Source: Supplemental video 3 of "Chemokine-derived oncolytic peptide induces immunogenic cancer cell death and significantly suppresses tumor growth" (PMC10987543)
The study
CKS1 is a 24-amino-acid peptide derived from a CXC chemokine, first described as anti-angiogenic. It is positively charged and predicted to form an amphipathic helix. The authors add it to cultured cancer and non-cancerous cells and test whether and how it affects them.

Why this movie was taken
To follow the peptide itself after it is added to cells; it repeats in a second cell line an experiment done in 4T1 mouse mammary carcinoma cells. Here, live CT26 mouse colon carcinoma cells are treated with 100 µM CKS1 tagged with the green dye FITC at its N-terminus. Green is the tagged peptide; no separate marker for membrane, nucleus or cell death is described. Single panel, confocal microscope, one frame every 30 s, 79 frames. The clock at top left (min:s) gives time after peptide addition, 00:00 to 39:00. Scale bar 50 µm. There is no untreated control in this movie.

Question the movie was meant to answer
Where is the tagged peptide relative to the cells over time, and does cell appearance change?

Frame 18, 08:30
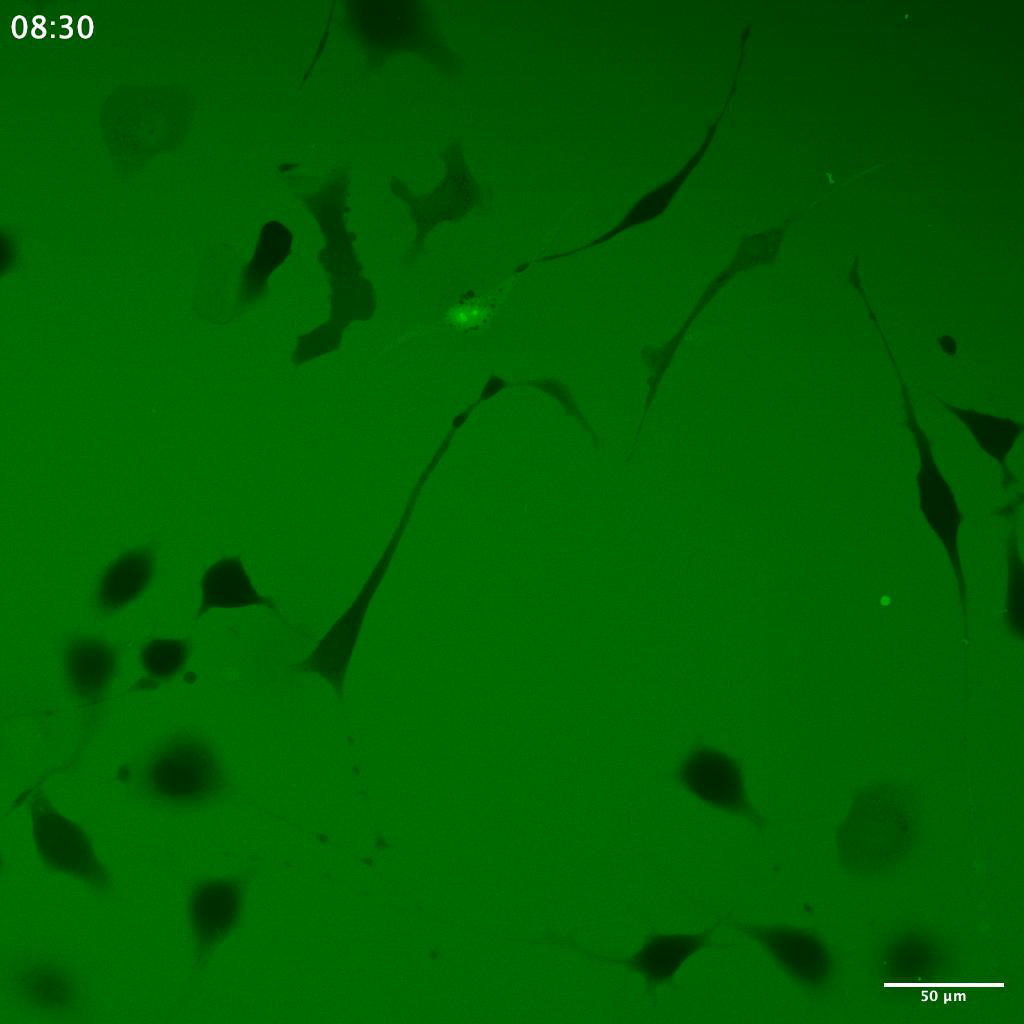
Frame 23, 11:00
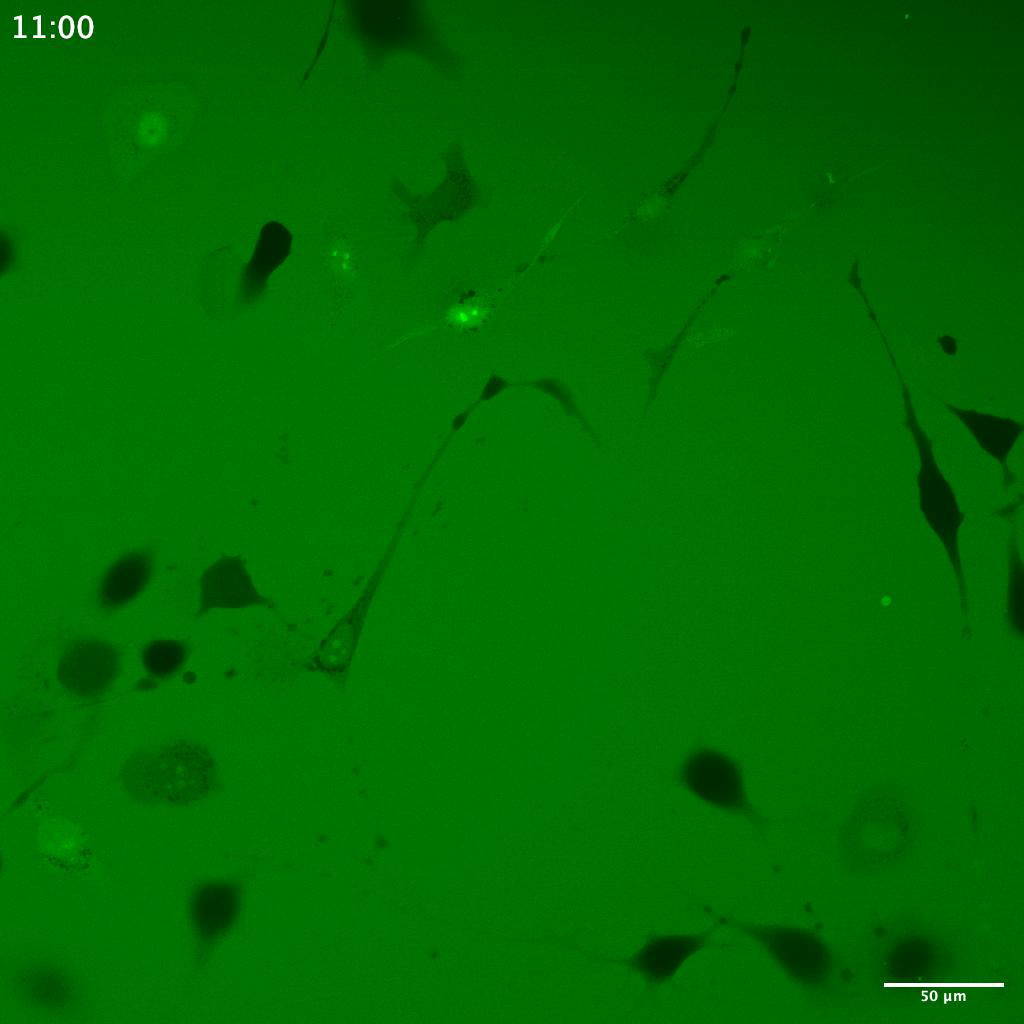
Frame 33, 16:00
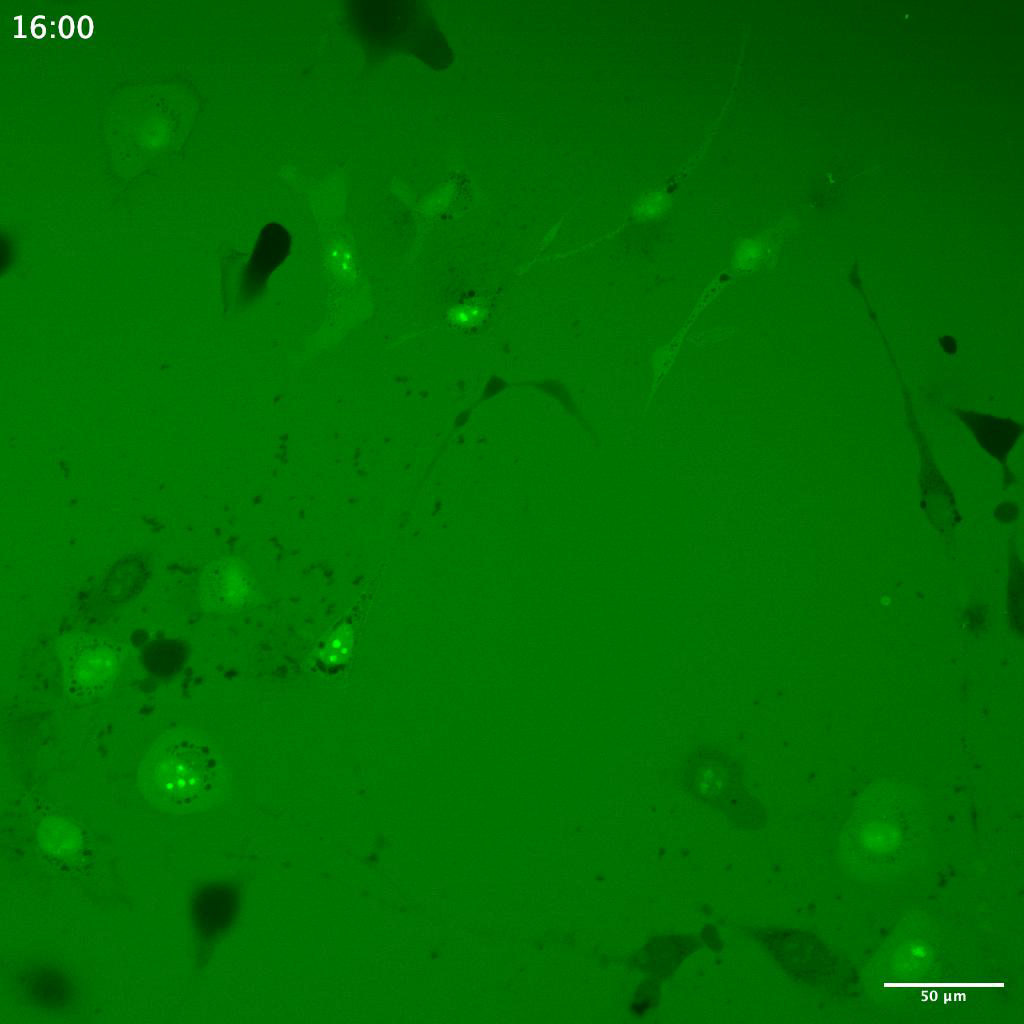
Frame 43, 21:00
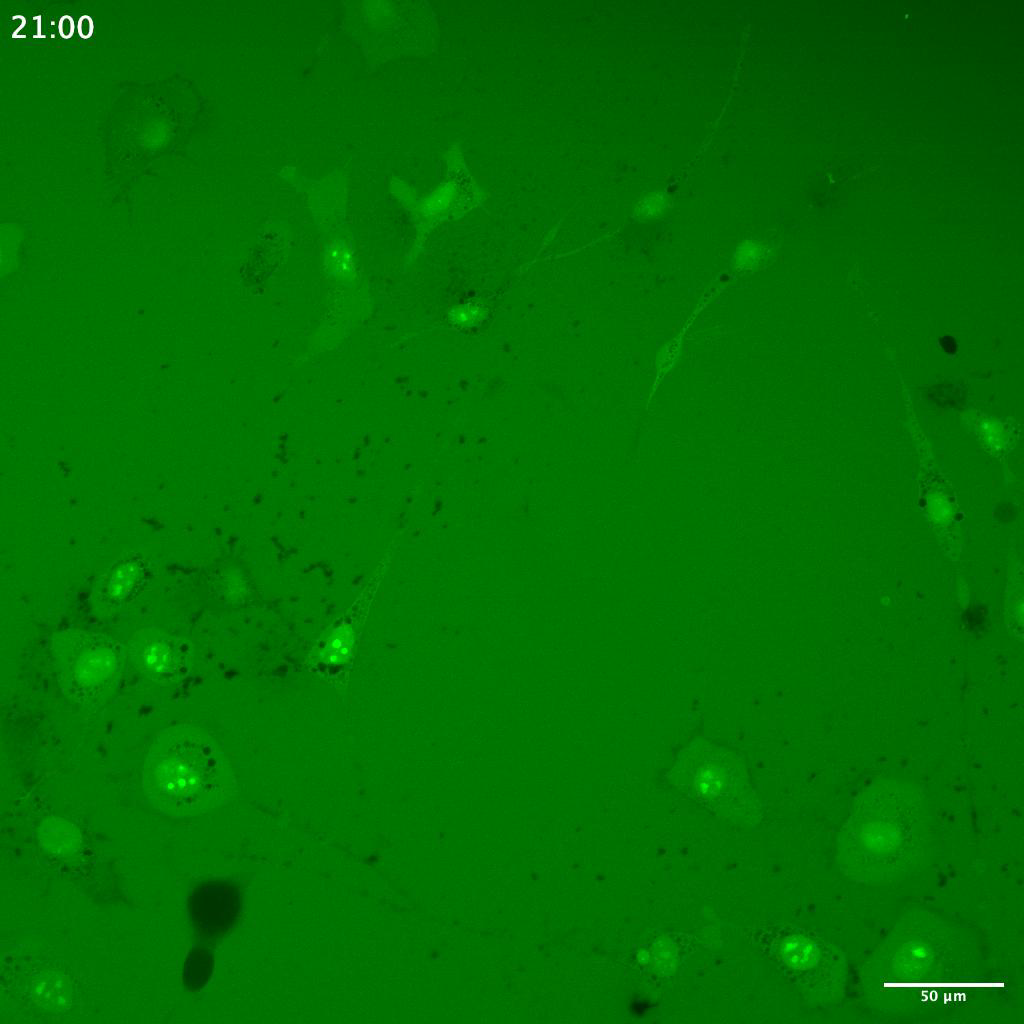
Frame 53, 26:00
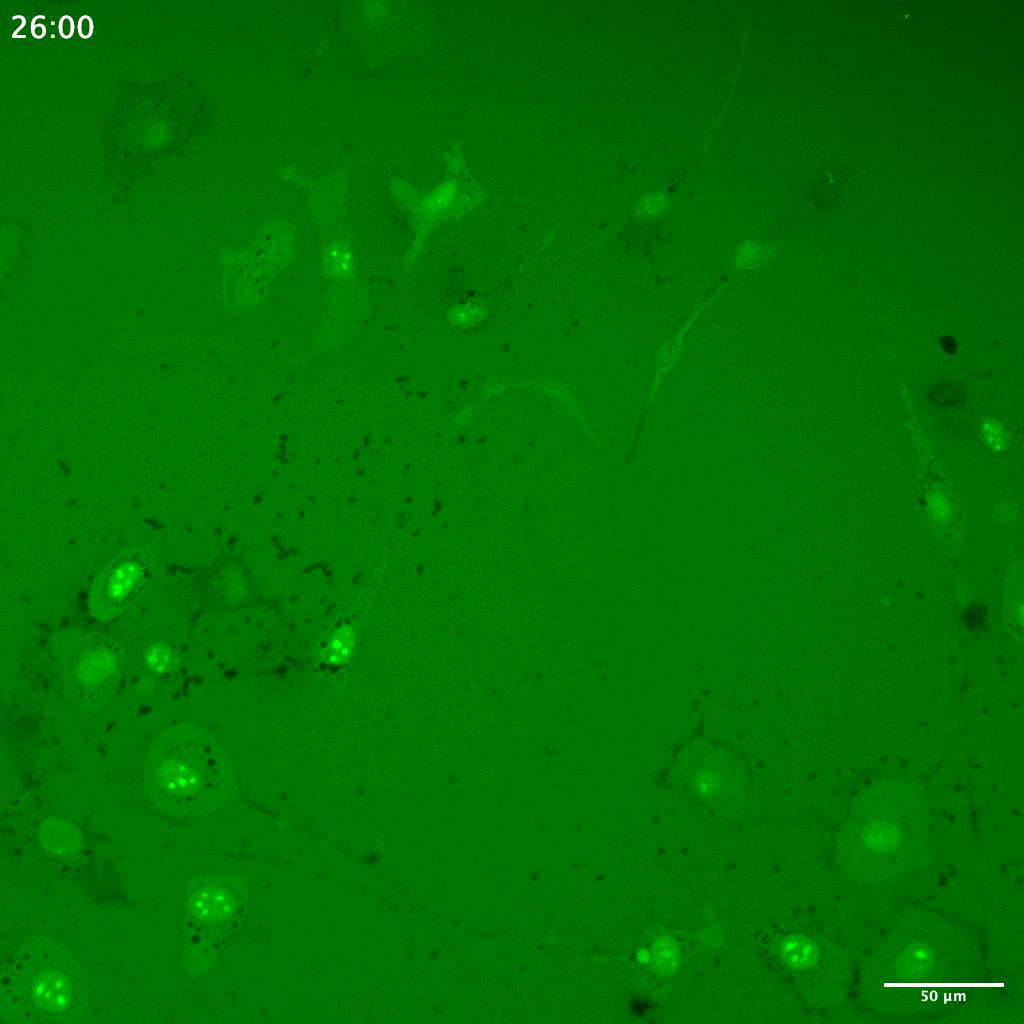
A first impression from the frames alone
Nucleolus-like spots capture CKS1 while the rest of the cell is still below bath level. Seen: several sharp spots inside a probable nucleus are brighter than their surroundings while the cell body is still darker than the medium (tripolar about 10:00-11:00, lower-left rounded 11:00, last cell 23:00). They then become the brightest sites in the cell. Known: nucleoli are rich in RNA and acidic proteins, and cationic peptides can bind both. Inference: nucleoli act as the highest-affinity sink for peptide that has just entered. The background mentions only a membrane-type amphipathic peptide, so an intracellular target is not expected from it. The binding may be a consequence of lysis and not its cause.

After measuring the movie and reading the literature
Lysing cells concentrate CKS1 in nucleolus-like spots
In 13 of 22 colon cancer cells measured in one movie, the tagged cell-killing peptide CKS1 concentrated in a few nucleolus-like spots as it entered the failing cell, and these spots became brighter than the surrounding fluid while the cell body was still dimmer than it.

What cannot be tested comes first. No nucleolar or DNA marker, RNase, free FITC or tagged control peptide exists in this dataset, so 'nucleolus' and 'binding of CKS1 itself' are inferences. The claim that nucleoli capture peptide first could be tested, and failed.

What is seen: CKS1 breaks into CT26 cells one by one. In 13 of 22 measured cells, one to five spots per section, most 4-23 um2, appear inside a bright oval taken to be the nucleus. They are absent before lysis. In 13 of 13 spotted cells the spots reached bath level while the cell body was still below it, at 0.79-0.98 of bath; three of these were close, at 0.96-0.98. Spots peak at 1.6-2.0 times bath, nucleoplasm at 1.3-1.6, and the body at about bath. Simple filling cannot exceed bath, so peptide is retained there or its dye is brighter.

Spots do not fill sooner. Their half-rise is later than nucleoplasm in 13 of 13, by under one frame. They cross bath earlier because they rise to a higher level. Other measurements also limit the reading: 9 of 22 cells lack clear spots, the cutoff was set after looking, texture correlation passes in those cells too, and spots later fade, with bleaching and release not separated.

Are they nucleoli? Probably (about 70%). Size, number and shape fit, and the paper's micrographs of 4T1 show large nucleoli in the control and a dense body after CKS1, though in another cell line and with fewer bodies than many spotted CT26 cells. Mouse heterochromatin foci remain possible; the Hoechst movie lacked the resolution to test this. Calcein kept in one 4T1 nucleus is fairly even, weak evidence against a pure dye effect.

Repetition is limited. The two FITC 4T1 movies are one field; nuclear-like enrichment recurs, but discrete spots are clear in 1 of 5 cells cropped.

The paper describes a surface ring and then entry. In the text read or keyword-searched, the legends, and Figs 3 and S4, I found no mention of peptide in nuclei or nucleoli, although Fig 3B shows a bright centre. Nucleolar accumulation of cationic peptides is published (PMC6009097); low-dose LTX-315 was not detected in nuclei (PMC4741498). What is left as new is this pattern for CKS1 at lysis, in 13 of 22 cells of one movie.

Verdict: real, unreported in what I read, and of an expected kind. It is mainly a caution that where peptide sits after lysis need not be the target that kills the cell.

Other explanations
Where the spots are:
1. Mouse chromocentres: about 18%. For: mouse cells, DNA binds cationic peptides. Against: 1-5 irregular spots, mostly 4-23 um2, is few and large. Not excluded: Hoechst movie 5 gave no separable foci.
2. Vesicles, blebs or aggregates over the nucleus: about 8%. Against: spots stay fixed within the oval while dark round bodies lie outside. For: in the one spotted 4T1 cell some spots may be cytoplasmic, and c665 has a bright body beside the oval.
3. Focus or lensing: about 4%. Against: absent before lysis, near twice bath at peak, smooth curves.
Why they are bright (separate question, compatible with nucleoli):
4. Fluorescein-driven binding or brighter FITC in a dense phase: about 20%. No control. Calcein kept in one 4T1 nucleus is rather even inside, with bright dots at its edge; weak evidence against, since it is efflux of another dye in another cell line.
5. Nucleoli filled ahead of the rest: about 3%. Against: spot half-rise is later than nucleoplasm in 13 of 13.

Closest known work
Nearest opened: PMC6009097. Cationic fluorescent cell-penetrating peptides NrTP-sC18* and N50-sC18* accumulate in nucleoli of cancer cells. Same: tagged cationic peptide, nucleolar pattern. Differs: designed nucleolar or nuclear sequences, described as non-toxic up to 50-100 uM, not lysing cells. Left as new: a chemokine-derived lytic peptide with no designed nucleolar signal, seen in 13 of 22 cells of one movie at lysis, without a marker.
PMC4741498 (opened): labelled oncolytic LTX-315 (1.5 uM) lies near mitochondria and not in the nucleus; different peptide, dye and far lower dose.
PMC4786410 (abstract only): NPM1 binds arginine-rich nucleolar motifs and rRNA; CKS1 has one arginine.
PMC2668802 (abstract only): basic clusters, RNA binding and nucleolar localisation of L22.
PMC6544201 (abstract only): negatively charged carbon dots stain nucleoli, so the pattern need not mean cationic binding.
PMC8943082 and PMC8241751: searched, nothing relevant.

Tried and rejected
- Earlier arrival in spots: rejected; half-rise later than nucleoplasm in 13 of 13 spotted cells, equal in the weak cell 'left'. Frame interval is 30 s, so leads shorter than that are not resolved well.
- Spot-minus-nucleoplasm at peak as proof: biased by choosing spots at peak. Replaced by pattern correlation with rotated nulls, which is itself not specific to spots, as 9 of 9 other cells also pass r>0.5.
- Hoechst foci count in movie 5: failed, one focus covering most of each nucleus.
- JC-1 movie 7 as cationic-dye comparison: bright cells saturated.
- First run_python call failed on import, no data.

